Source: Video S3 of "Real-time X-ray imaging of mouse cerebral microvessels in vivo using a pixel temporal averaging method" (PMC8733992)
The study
The authors film iodine contrast agent passing through brain blood vessels of living, anaesthetised adult male ICR mice with synchrotron X-rays, and compare ways of processing the image sequences.

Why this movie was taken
It is part of the reduced-dose test. An aluminium filter in the incident beam cut the photon flux to less than a quarter of normal. Contrast agent (180 µl, 280 mg iodine per ml) was injected into the internal carotid artery at 133.3 µl/s, synchronised with the detector. This file is the version processed by conventional temporal subtraction, in which a mask image taken without contrast agent is used to remove the static tissue and bone. Single greyscale panel, no fluorescent marker; the grey level reports the change in X-ray absorption relative to the mask. X-ray energy 33.2 keV in the synchrotron set-up; exposure 33 ms per frame, detector set to 30 frames/s; 100 frames in the file. Detector pixel 6.5 µm, but the movie's scale is unsure; no clock or scale bar is visible in the frames supplied.

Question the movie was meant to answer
At reduced photon flux, what can be seen of the blood vessels and the background over the perfusion process with conventional temporal subtraction?

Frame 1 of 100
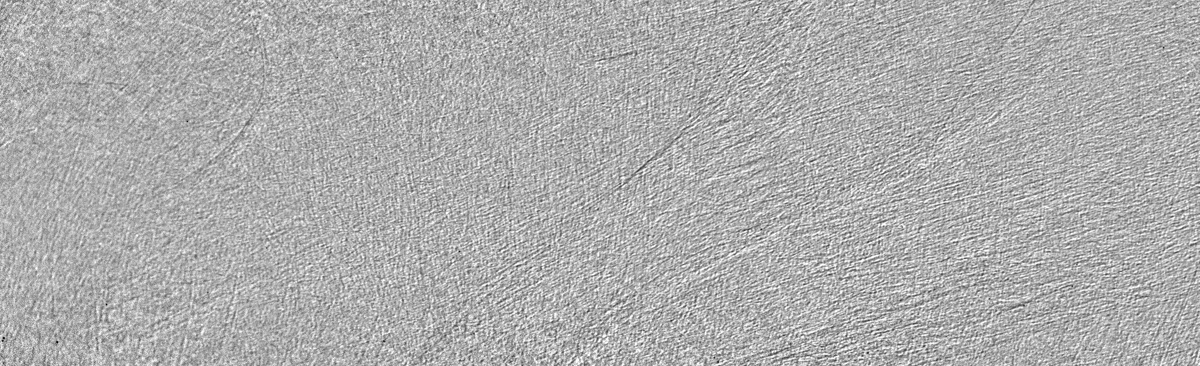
The mouse brain is fed largely by the internal carotid arteries, which supply the cerebral arteries at its base. These branch into pial arteries over the cortex, then arterioles that dive into the tissue and a capillary bed where oxygen and glucose are exchanged, before venules, veins and dural sinuses drain the blood. Plasma and red cells absorb X-rays much like the surrounding brain, so this tree is invisible until iodine enters it; 33.2 keV sits just above iodine's K-edge, where its absorption jumps. The intact blood-brain barrier should keep the agent inside the vessels, so darkening or brightening would trace lumen filling and washout. The injection lasts about 1.35 s, roughly 40 frames, and its rate probably exceeds natural carotid flow, so it would drive filling rather than passively ride the blood.

At this moment the vessels hold no detectable iodine: no branching, tapering tree stands out, even close up. Brain, skull and scalp have mostly cancelled against the mask. The fine, sweeping streaks and a few sharper lines probably come from fur, skin or bone edges shifted slightly by breathing or heartbeat, with photon noise added, rather than from vessels. This is the pre-contrast baseline, though very small vessels could be hidden in that texture.

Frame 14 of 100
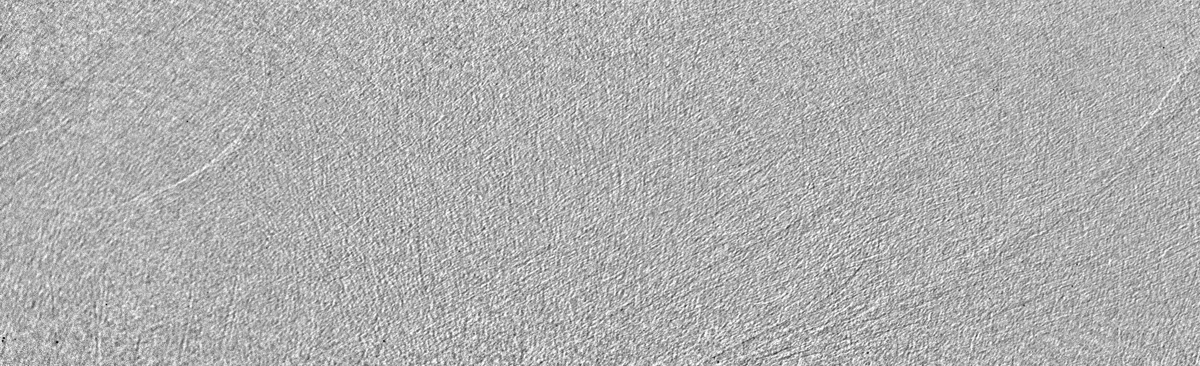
The cerebral vessels still show no iodine after about 0.43 s. No branching tree fills, and no front advances along a tapering lumen, so either the bolus has not reached this territory or too little has arrived to rise above the noise.

What changes instead is the position of the head tissue. A curved edge that was dark at baseline almost cancels around frame 5, then returns bright along nearly the same course by frame 7 and persists, as does another long arc at the far side of the field. Iodine filling should not reverse a structure's sign this way. A fixed edge passing through its mask position and out the other side would, so these arcs are probably skull margins or sutures, or skin folds, rather than arteries.

The displacement outlasts a typical mouse heartbeat (roughly 0.1–0.15 s), so breathing is the likelier driver, though a push from the injection cannot be excluded.

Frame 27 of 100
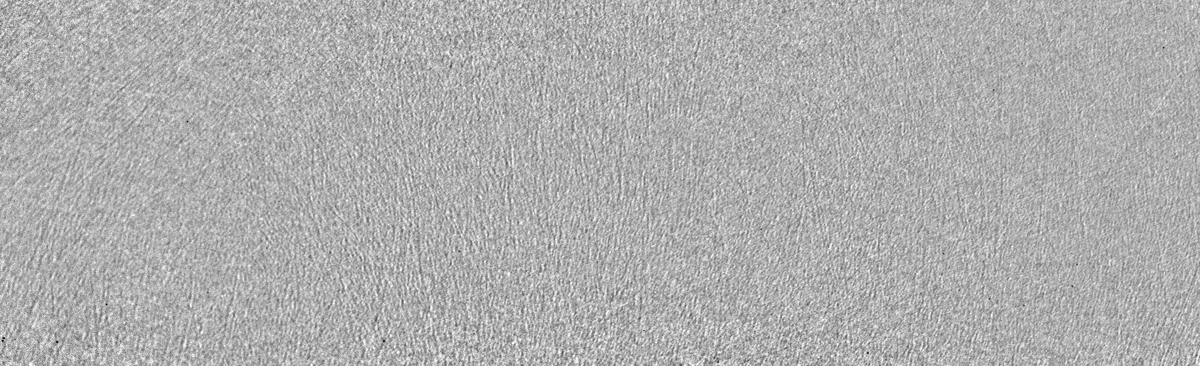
The cerebral vessels remain without detectable iodine at about 0.87 s. The strongest test comes around frames 25–26, when the head returns almost to its mask position and the tissue cancels nearly everywhere, yet no branching tree appears. Bolus arrival is therefore probably still to come, although small or dilute vessels could lie below the noise at this photon flux.

The head itself keeps moving. The bright arcs fade by frame 18, then streaks strengthen on one side of the field while the other stays quiet, which suggests a slight tilt or uneven tissue shift rather than uniform sliding. At frame 23 the curved edge turns dark and other long dark-and-bright lines appear, but almost all are gone by frame 25. Iodine would not clear that fast during filling, so these are displaced bone or skin edges. The same jerk was present at frame 2 and did not recur in the 0.7 s between. A mouse heart would have beaten several times in that interval, whereas anaesthetised mice are known to take brief snatched breaths of about 0.2 s (PMC6154312). A breath is therefore the likelier cause, although one repeat is thin evidence and breathing was not recorded.

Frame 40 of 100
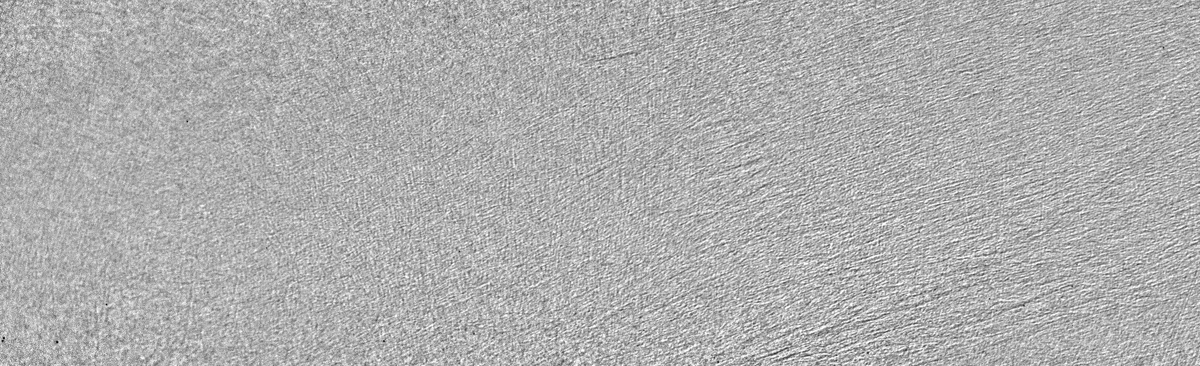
The cerebral vessels still show no detectable iodine at about 1.3 s: no branching lumen fills and no front advances. If injection had begun with the first frame it would be nearly finished, so it probably started later or the bolus is delayed; weak filling in small vessels could still be lost in noise.

The head repeats its earlier excursion. Both long arcs return bright from about frame 28, stand out at 30–35 and fade by 38–40, along the same courses as before. The dark phase (frames 2 and 23), near-cancellation (4–5 and 26) and onset of the bright phase (7 and 28) each recur after 21 frames, or 0.7 s, about 86 cycles per minute. That is far too slow for a mouse heartbeat, known to be about 400–600 per minute under isoflurane (PMC6154312), so breathing remains the best explanation.

By frame 40 the tissue near the curved edge cancels while the opposite side carries strong streaks, suggesting rotation or tilt. Because streak direction changes across and between frames, I now think most streaks reflect displaced tissue texture rather than individual hairs.

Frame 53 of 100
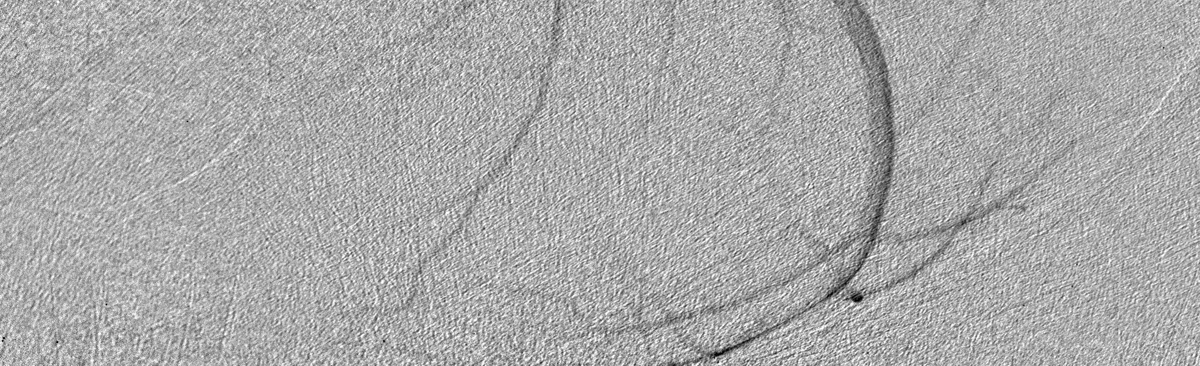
Iodine now reaches this territory and fills the arterial tree from large to small. It appears in the upper part of a wide, curved artery at frame 42 (about 1.4 s), and by 44 its front tapers into the bend. Only one frame later, at 45, the trunk is filled to its lower end, its first branches begin to show, and a separate slender artery starts to fill. The trunk reaches half its later contrast by about frame 44, the main branches at 48–49; thinner branches are still filling at 53, as expected where flow divides into smaller, slower vessels.

The trunk is darker along its outer curve from the start, and its paler inner side leads toward a paler branch at the bend. Agent and unlabelled blood may stream side by side before mixing, though an overlapping vessel could look similar. The dense spot at one branch is probably a vessel running along the beam. The trunk is possibly the middle cerebral artery, whose territory was chosen in closely matched mouse experiments (PMC7467167), but this view alone does not prove it. No venous phase is recognisable yet.

The head repeats its jerk at 44 and near-cancellation at 47, about 0.7 s after 23 and 26, strengthening the case for breathing. The artery persists through that cancellation, so its darkening is iodine, not displacement.

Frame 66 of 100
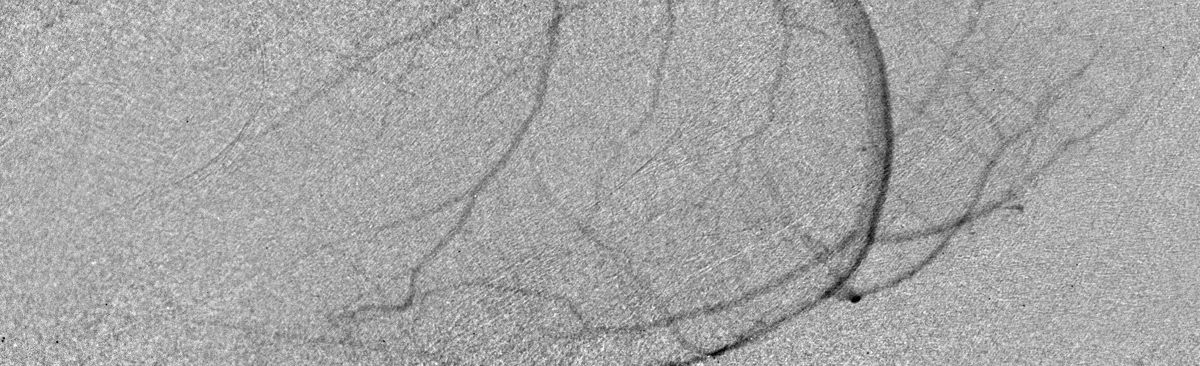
Iodine is now carried deeper into the arterial tree and begins to enter the microcirculation. The slender artery away from the trunk fills past its sharp bend by frame 57, then into side and terminal twigs by 66. Beyond the trunk's bend, the branches gain a fine arbor over the same 0.43 s, reaching half their later contrast around 56, about 0.4 s after the trunk. Part of this late clarity comes from the tissue nearly cancelling at 66, but many branches had already darkened steadily through the streaks at 57–64.

The tissue between these branches also starts to grey from about frame 55 and keeps darkening to 66, while tissue outside the territory hardly changes. This spatially restricted rise is probably iodine in arterioles and capillaries too small to resolve; motion would not build steadily through every head position. It is faint enough to be hard to see in single frames.

The trunk gains only slightly more contrast, so contrast-rich blood is probably still entering. Its darker outer side persists, which fits streams that mix slowly, though overlap remains possible. No converging veins are recognisable.

The bright arcs dominate again from about 49 to 56, and the head realigns near 66–68, keeping the roughly 0.7 s breathing-like cycle.

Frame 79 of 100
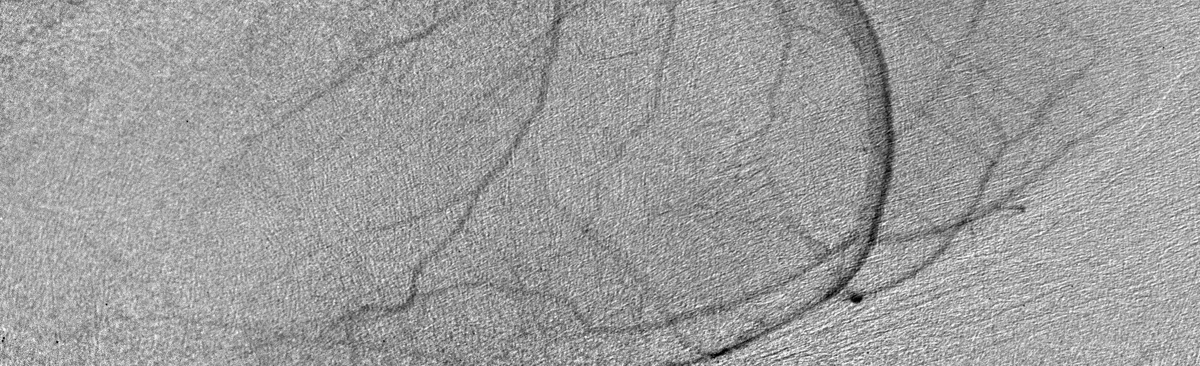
The large arteries have reached a plateau while iodine goes on accumulating in the tissue. Contrast-rich blood still enters the trunk about as fast as it leaves, so the main branches hold their darkness to about 2.6 s. The trunk has now carried contrast for about 1.2 s, close to the nominal 1.35 s injection, so washout should follow soon if its filling mirrors the injection. Its outer side stays darker, so the two streams, if that is what they are, remain unmixed.

The tissue inside the trunk's bend and among the fine arbor is clearly greyer by 77–79, having darkened progressively since before frame 66, and exceeds any change in tissue outside the territory. Because it grows through opposite head positions, displacement does not explain it; iodine in unresolved arterioles and capillaries probably does. No draining vein is yet recognisable with confidence.

The finest twigs are clearest near frame 68, when the tissue almost cancels, then sink into streaks by 73–77. The larger branches do not fade with them, so this is masking by motion, not emptying.

Near-cancellation at 26, 47 and 68 gives a cycle of 0.7 s, roughly 86 per minute, and the bright arcs return at 70–77, again favouring breathing.

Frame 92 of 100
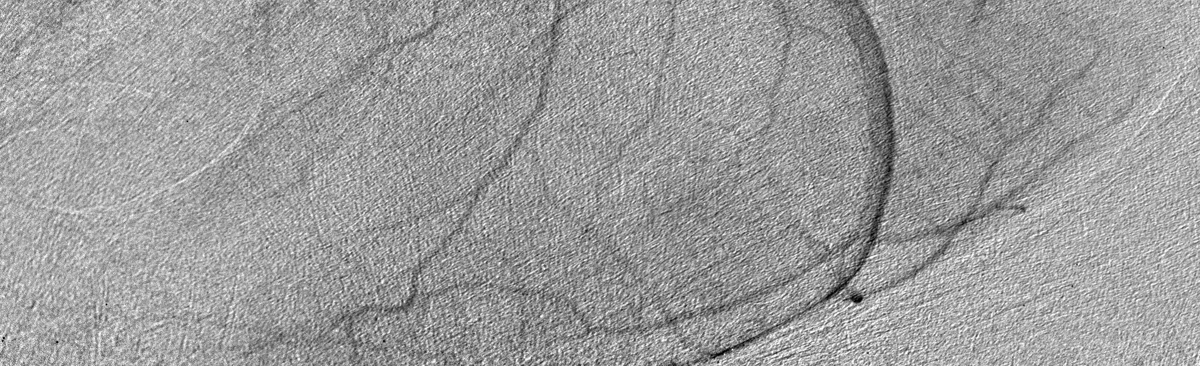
The arteries still hold most of their iodine at about 3.0 s while the microcirculation goes on filling. When the head nearly realigns with the mask at frame 88, a soft grey blush lies inside the trunk's bend and among the fine arbor beyond it, while tissue outside this territory stays pale. The blush deepens further between 80 and 92 through different head positions, as iodine spreading through unresolved arterioles and capillaries would.

A broad, faint, straight band also emerges on the far side from the trunk, beyond a slender oblique artery and roughly parallel to it. By 84–92 it is darker than the tissue on either side, and it has no sharp vessel wall. Its late appearance, roughly 1.3 s after the trunk began filling, and its width suggest a large vein or dural sinus receiving dilute contrast, although an edge of perfused tissue could look similar.

The trunk has now carried contrast for about 1.7 s, outlasting the nominal injection without clear washout, against my expectation. A delayed tail from the catheter or slow clearance by native blood could explain this. Some branches look slightly paler at 92, but renewed streaking makes that uncertain.

The jerk at 85 and realignment at 88 extend the roughly 0.7 s breathing-like rhythm.

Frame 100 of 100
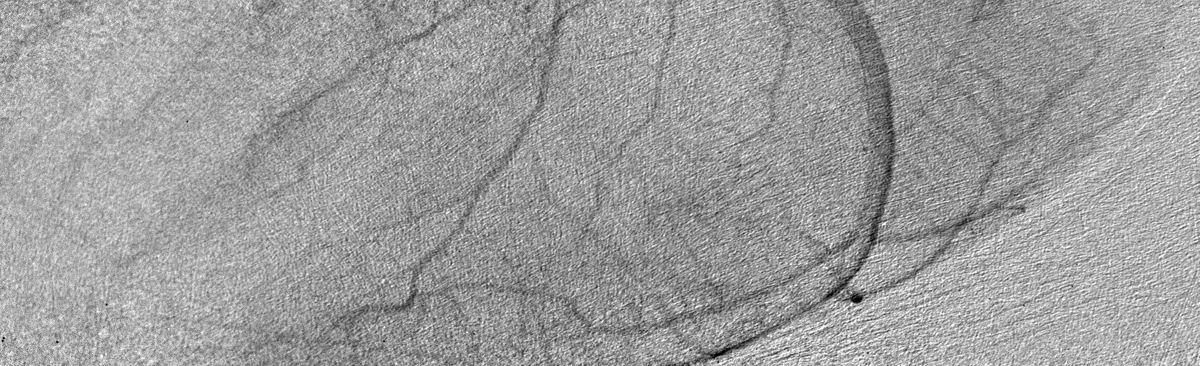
Iodine is still in both the arteries and the microcirculation when the recording ends at about 3.3 s, so the film captures filling and tissue perfusion but not full washout. The trunk has carried contrast for about 1.9 s. At matched points of the breathing cycle its darker outer side is roughly a tenth paler at 92–100 than at 71–79, while its inner side is unchanged; a main branch beyond the bend pales by a similar amount and the slender artery hardly at all. Native blood may be beginning to dilute the bolus along the trunk, but the change is small.

The grey blush inside the trunk's bend and among the fine arbor reaches its deepest level here, though it now rises only slowly. On the far side from the trunk, tissue is also grey along a slender oblique branch, and the broad faint band beyond that branch remains darker than the tissue on both of its sides. The grey beside the branch may be perfused tissue; the band is more likely early venous drainage than a simple territory edge, but neither converging tributaries nor flow direction can be seen.

The bright arc stays strong to about 96 and fades by 100, continuing the breathing-like cycle. At this reduced flux, larger arteries remain readable throughout, while motion and noise limit the finest vessels, the blush and any vein.

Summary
Arterial blood enters this part of the mouse brain through a wide curved trunk, possibly the middle cerebral artery, divides into finer arteries and perfuses a microvascular bed. Iodine makes the lumens visible; the blood-brain barrier should keep it inside them. Until about 1.3 s no vessel held detectable contrast. Iodine entered the trunk at about 1.4 s and reached its lower end and first branches by 1.5 s. Slender arteries and fine twigs filled progressively to about 2.2 s. From about 1.8 s the tissue between them also began to grey, probably as agent entered arterioles and capillaries too small to resolve, and this blush deepened to the end at 3.3 s while the larger arteries stayed dark. From roughly 2.7 s a broad faint band, probably an early dilute vein or sinus, emerged away from the trunk. Full washout did not appear. Because the injection probably exceeded natural carotid flow, these times describe driven filling rather than resting circulation. Throughout, the head moved every 0.7 s, about 86 times a minute, probably with breathing.

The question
The movie answers this partly. At reduced flux, conventional temporal subtraction clearly shows the trunk and main branches from filling to the end (frames 42–100; see 53, 79 and 100). Fine twigs are visible but depend on head position: they are clearest near mask alignment (66–68) and sink into streaks at 73–77. The perfusion blush builds from about frame 55 but is easy to see only later, as at 88 and 100. The background is not removed: photon grain persists throughout, with displaced tissue texture and bright or dark edges at 2, 7, 23, 31, 55 and 93–96. Venous drainage is suggested, not demonstrated. Video S4, which appears to be a temporally averaged version of the same run, shows the same tree, blush and band with far weaker streaks, so much of what is hidden here is recoverable. Its filling is spread over more frames, with the trunk detectable from about frame 35 rather than 42, so this version keeps the sharper arrival time.

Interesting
First, the trunk is darker along its outer side from frame 43 to 100. Agent and native blood may run as unmixed streams, which could deliver unequal contrast to different branches. The trunk-like artery in the full-flux run (Video S1) and its averaged counterpart (Video S2) is darkest in iodine along its centre instead, so the asymmetry is not inherent to the method. Confidence is low to moderate, because an overlapping vessel could look the same; rotating the view and varying injection rate would test it.

Second, the trunk retains contrast for about 1.9 s, beyond the nominal 1.35 s injection, with only slight late paling of its outer side. A catheter tail or slow clearance could explain this. The persistence is fairly certain, the cause is not; a longer recording with measured injection pressure and carotid flow would help.

Third, a broad faint band becomes darker than the tissue on both sides about 1.3 s after arterial arrival. A vein or dural sinus fits this late, soft, wide filling, and a broad channel also appears late in the full-flux run, about as long after arterial arrival. Confidence is moderate to low, since the edge of the perfused territory is possible; a longer recording that followed the band through washout would distinguish them.

